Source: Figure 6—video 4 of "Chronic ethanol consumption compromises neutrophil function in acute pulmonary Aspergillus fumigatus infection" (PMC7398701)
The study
The authors give male C57BL/6J mice ethanol in their drinking water for 12 weeks (5% in week one, 10% in week two, then 20% for 10 weeks), while controls get water. They then test immune responses, mainly to lung infection with the fungus Aspergillus fumigatus.

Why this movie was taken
It is one of four intravital recordings comparing control and ethanol-treated mice, each given vehicle (saline) or LPS, a bacterial inflammatory stimulus. This one is an ethanol-treated mouse given LPS, with no fungal infection. LPS was injected 2 h before the cremaster muscle was exposed, spread out and superfused with warm PBS. Post-capillary venules were filmed with a 20x objective. It is a single greyscale view; the paper does not name a dye or label. The authors call a leukocyte adherent if it stays still for at least 30 s, and rolling if it moves more slowly than the red cells in the vessel. Frame interval and scale are not given; many frames in the file are repeats.

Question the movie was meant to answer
How do leukocytes behave in the venules of an ethanol-treated mouse after LPS, and how many roll or adhere?

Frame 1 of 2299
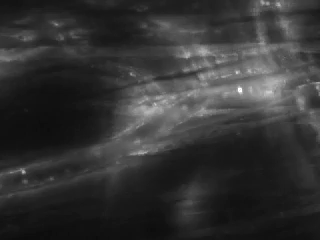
A post-capillary venule drains blood through the mouse cremaster, running as a pale, walled band between dark muscle. The pale band broadens toward a junction with a crossing vessel, but much of that breadth is glowing muscle and connective tissue rather than a much wider lumen. In such venules, red cells normally fill the fast central stream while leukocytes, mostly neutrophils, are pushed toward the endothelium. There, P- and E-selectin capture them through short-lived bonds, so they roll; chemokine signals can then activate their β2 integrins to grip ICAM-1 and arrest them. LPS, sensed through TLR4, usually raises selectins and ICAM-1 within hours, and exposing the muscle itself provokes some rolling. The recording asks whether 12 weeks of ethanol alters this response, by changing the endothelium, the neutrophils or both.

Two hours or more after LPS, the venule holds roughly ten compact bodies, probably leukocytes: a small group in the upstream stretch, one of them at the wall, and an especially bright one close to the junction. Finer bright grains along the vessel could be leukocytes, wall or perivascular tissue; with no dye named, brightness cannot identify them. A single frame cannot separate rolling from adhesion or show flow. Cells that hold position for 30 s would be adherent; those creeping behind the red cells would be rolling.

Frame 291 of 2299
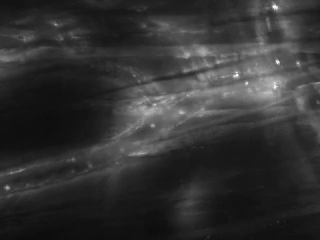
Leukocytes are moving along this venule from the upstream stretch toward the junction, most likely by rolling, because individual cells stay close to the wall and cover only short distances between frames. The bright cell nearest the junction creeps forward, slows, then moves further ahead. That uneven progress fits selectin bonds forming at the cell's front and breaking at its rear under shear. Several others behind it move the same way, and new cells enter after them, so this endothelium still supports capture. Cells also travel down the crossing vessel, so the traffic is richer than the first frame suggested.

A thin side branch feeds the venule too. One leukocyte there advances in jerks, sits almost still twice, then lets go near frame 250 and slips quickly into the venule. It may have been held by adhesion bonds, or squeezed in a vessel hardly wider than itself.

None of the rollers in the venule stops for good, so lasting β2-integrin arrest is not seen in them. One grain on the venule wall near the junction does hold its place while a cell rolls past it; it could be an adherent cell or wall tissue. Without the frame interval or resolvable red cells, neither speed nor the 30-s criterion can be tested, and ethanol's effect needs the control recordings.

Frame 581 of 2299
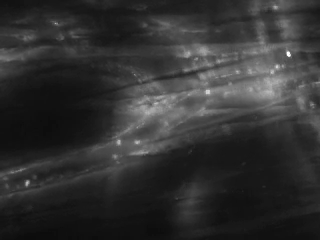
Rolling leukocytes converge on a common outflow at the junction, which is how post-capillary venules drain. Cells in the main venule creep toward it along its whole length, while a bright cell descends the crossing vessel to meet them. At least one leukocyte passes through and turns down the vessel beyond, so this is a directed stream rather than cells wandering along the wall. Each advances in small steps with others following along similar paths, as expected when selectin bonds keep forming and breaking and endothelial capture sites are reused.

A second thin side branch also delivers a leukocyte, which comes into view around frame 360 and creeps toward the venule, so small feeders as well as the two large vessels supply rollers.

Close to the junction, a bright cell rolls away from the wall grain that held its place before. The grain stays put and may be an adherent leukocyte or wall tissue. Rolling clearly dominates, so arrest signals or integrin activation are probably weak here, though low adhesion alone cannot implicate ethanol.

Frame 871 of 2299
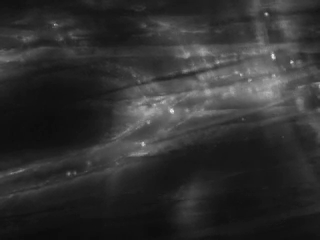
Leukocytes keep rolling toward the junction, but cells in the same venule move at clearly different speeds. Two enter the middle of the venule from nearly the same place: one advances steadily, while the other, nearer the opposite wall, covers about half that distance and has almost stalled by the end. It may meet lower shear, denser selectins or early β2-integrin engagement. It is a candidate for arrest, not yet an adherent cell.

The pair in the upstream stretch keeps advancing, with no obvious bright cells behind it, so delivery there may be uneven. The leukocyte in the second side branch drops into the venule by about frame 720. The bright cell from the crossing vessel rolls into the outflow and leaves. Another follows it, dropping quickly at first and then slowing sharply at the junction, where flow probably weakens or wall contact increases.

A bright body darts through the muscle beside the venule around frames 630–660, in a narrow path that is probably a capillary, at roughly 25 times the typical rolling speed here. Blood-borne bodies elsewhere in this tissue therefore move far faster, which supports wall contact as the brake on the venule's cells. Every leukocyte I can follow in the venule still moves, so capture works but firm arrest remains unproven; fixed bright spots could still be tissue.

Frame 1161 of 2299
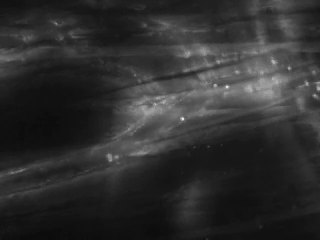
Rolling is still the main behaviour, and the best candidate for arrest has not arrested: the leukocyte that nearly stalled in mid-venule moves on, quickly at first and then in shrinking steps. Its braking was therefore reversible, as expected if selectin bonds, perhaps with partly activated β2 integrins, slowed it without a lasting grip. In other work on mouse neutrophils, intermediate-affinity LFA-1 supports slow rolling and only the high-affinity form holds a cell still [PMC8417109]. The bright body ahead also slows and then speeds up, separating into at least two cells travelling together.

In the upstream stretch, trailing leukocytes catch those ahead and bunch up, while the stretch behind empties. Neighbours under similar flow thus roll at different speeds, probably because their bonds differ in number or lifetime, and delivery does come in bursts.

Cells still descend the crossing vessel, slowing at the junction, and more appear in the outflow beyond. On the venule wall near the junction, one dim grain stays fixed while a neighbouring cell rolls away. It may be an adherent cell, though fixed wall tissue would look the same and it has not moved since the start.

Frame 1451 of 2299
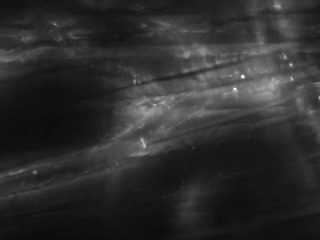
Speed swings along the way are clearest here: leukocytes slow and re-accelerate individually, without visible permanent arrest. The bright pair that seemed to travel together splits, its leader pulling far ahead toward the outflow while its follower barely moves, speeds up, then nearly halts again. The follower passes across a dark line near the junction without stopping, so that line is probably an overlying fibre and not a wall between two vessels. The cell that had braked in mid-venule creeps at first, then accelerates and closes on that follower. Such reversals within one lumen suggest varying selectin bonds, possibly with transient β2-integrin contact, though local shear could also change near the junction.

In the upstream stretch, the bunched cells advance slowly and end up side by side across the lumen. A new leukocyte enters the emptied stretch behind them and rolls faster, so delivery has resumed. The crossing vessel likewise clears, then sends down a fresh string of cells.

Two bodies come close to stopping. A leukocyte enters the first side branch, advances in jerks and from about frame 1380 scarcely moves. Near the junction, a speck about half a leukocyte's width appears on the wall behind the follower around frame 1390 and holds there; it could be a platelet or a fragment left by a rolling cell. These frames cannot establish a 30-s stop for either.

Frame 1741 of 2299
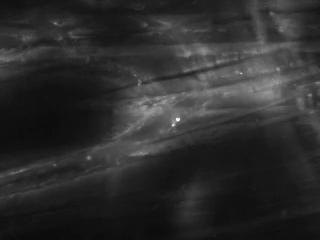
Rolling remains reversible here: the leukocyte that had stalled near the junction resumes, so it never arrested. The cell behind it draws level, passes and reaches the junction first. The two follow parallel lanes in the same venule, so they probably differ in their bonds or in the shear at their part of the wall.

The bunched cells from the upstream stretch separate as they move on. Their leader moves quickly, brakes sharply, then resumes slowly while another closes in behind, which suggests stronger selectin bonding, transient β2-integrin contact or locally weaker flow. Two newer cells upstream keep nearly constant spacing, so bunching develops only when one of them brakes.

The longest near-stop is in the first side branch, where a leukocyte creeps only one to two cell widths through the whole interval. Firm adhesion or a tight fit in so thin a vessel could both hold it.

The small speck on the wall near the junction leaves its place after about frame 1510, creeps some three leukocyte widths, and is fixed again from about frame 1650. Because it travelled there, it is not wall tissue; at half a leukocyte's width, a platelet or cell fragment is more likely than a whole adherent cell, and 30 s remains untestable. The crossing vessel still delivers cells, though those in it are dim by the end.

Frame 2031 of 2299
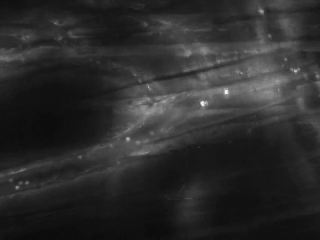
Rolling slows close to a standstill and then recovers, again without arrest. Two bright leukocytes in mid-venule creep forward side by side for most of the interval, then the leader speeds up and pulls away while its partner follows more slowly. A third, dimmer body seems to catch up with the partner. Release of one cell before its neighbour favours differences in each cell's own selectin bonds or transient β2-integrin contact over a vessel-wide change in flow.

The strongest release is in the first side branch: the leukocyte held there lets go near frame 1755 and rolls into the venule by about 1830. More cells creep into that branch behind it.

A free-flowing body gives the missing speed reference. Between about frames 1957 and 1985 it shoots down the same venule, smeared into a streak, at roughly fifty times the typical rolling speed, and passes the two creeping cells. Blood is therefore moving fast while they crawl, so wall bonds, not stagnant flow, are slowing them.

Delivery resumes in bursts: several cells enter upstream, while the older pair ahead spreads apart. A fresh group descends the crossing vessel, gathers at the junction and edges into the outflow. The small speck on the wall near the junction holds its place throughout. It had crept there, so it is an attached body, but its size still suggests a platelet or fragment.

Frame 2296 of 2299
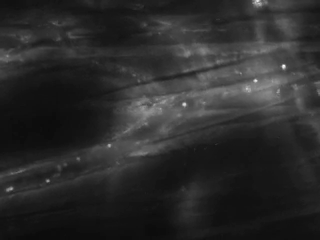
Leukocytes again brake, bunch and let go before the junction. The leader that had pulled away takes ever smaller steps and almost stops, two trailing cells close in, and a tight cluster forms. One cell then slips past along the vessel edge and moves on, while the cluster only creeps. Overtaking within so short a distance points to differences in each cell's selectin bonds or transient β2-integrin contact, perhaps with cell-to-cell contact holding the cluster, though slower local flow could contribute.

In the upstream stretch, the group strings out along the vessel and a fresh bright pair follows. In the crossing vessel, one cell speeds up, then slows sharply at the junction, and a large new cluster appears behind.

The first side branch now holds the best leukocyte candidate for arrest: one body keeps its place for the whole interval, while another ahead creeps on toward the venule and a third closes in behind. A tight fit in the thin vessel could stop it as well as integrins could. The small speck on the venule wall near the junction also stays fixed, but is probably too small to be a whole leukocyte. Overall, the LPS-exposed venule here supports rolling with little visible arrest; attributing that to ethanol needs the controls.

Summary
Post-capillary venules collect blood from the cremaster while their endothelium catches passing leukocytes. Selectin bonds form at a cell's front and break at its rear, so it rolls; chemokine-activated β2 integrins can then stop it. Here the bright bodies, probably leukocytes, mostly roll. One main venule of fairly even width carries them to a junction with a crossing vessel and a common outflow, and two thin side branches add a few more. Between 581 and 871 one cell nearly stalls, but by 1161 it has moved on. Neighbours then bunch, separate and overtake: a bright pair splits by 1451, and its stalled follower resumes by 1741. From 2031 to 2296 cells brake into a tight cluster before the junction while one slips past. In one side branch a leukocyte is almost still from about 1380 to 1755, then lets go and enters the venule. A free-flowing body passes at about 1957–1985, roughly fifty times faster than a typical roller. A small speck creeps along the wall near the junction and stays fixed from about 1650 to the end. Without a frame interval, these times cannot be converted to seconds.

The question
The movie answers the question partly. In this ethanol-treated, LPS-injected mouse, about ten or more leukocytes are visible in the venule at once, nearly all rolling slowly and unevenly, and no full-sized cell is seen to arrest lastingly there. The fast streak shows that these cells really lag behind the flow. The held cell in the side branch (about 1941–2296) is the best adherent leukocyte candidate; the fixed speck is attached, but half a leukocyte's width. The 30-s rule still needs the frame interval, and unlabelled bodies cannot be identified as neutrophils. In the companion recordings, the LPS-treated control venule shows about three times as many moving bodies, though it is also wider, and several others appear to hold position; the two vehicle venules show fewer, about four or five at a time. That fits LPS still increasing rolling after ethanol, but less than in the control. One venule per group, with different calibre and brightness, cannot prove it; counts from several mice are needed.

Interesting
1. Near-arrest repeatedly reverses and cells cluster before the junction (871–1161, 1451–1741, 2031–2296). β2 integrins may engage only briefly, as intermediate-affinity LFA-1 supports slow rolling and the high-affinity form arrest [PMC8417109]; lower shear or contact through PSGL-1 and L-selectin could also contribute. I am confident of the reversals, unsure of the cause. Test: block LFA-1, Mac-1 or L-selectin, superfuse chemokine, and map flow with tracer beads.

2. Leukocytes stick and release in a thin side branch (1–250, 1380–1755, and one still held from about 1941). I am confident of the holds; adhesion and a tight mechanical fit are both possible. Stiff, activated neutrophils could lodge without integrins. Test: block β2 integrins, measure vessel calibre, and compare cell stiffness with and without ethanol.

3. Small bright specks stream along fixed, curved paths in the muscle beside the venule through much of the recording, over ten times faster than a typical roller. They are probably platelets or leukocytes in capillaries, not debris, because they repeat the same routes in one direction. I am confident of the directed traffic, unsure of the identity. The speck on the venule wall may be the same kind of body. Test: label platelets (CD41), neutrophils (Ly6G) and endothelium (CD31), with continuous timed imaging.

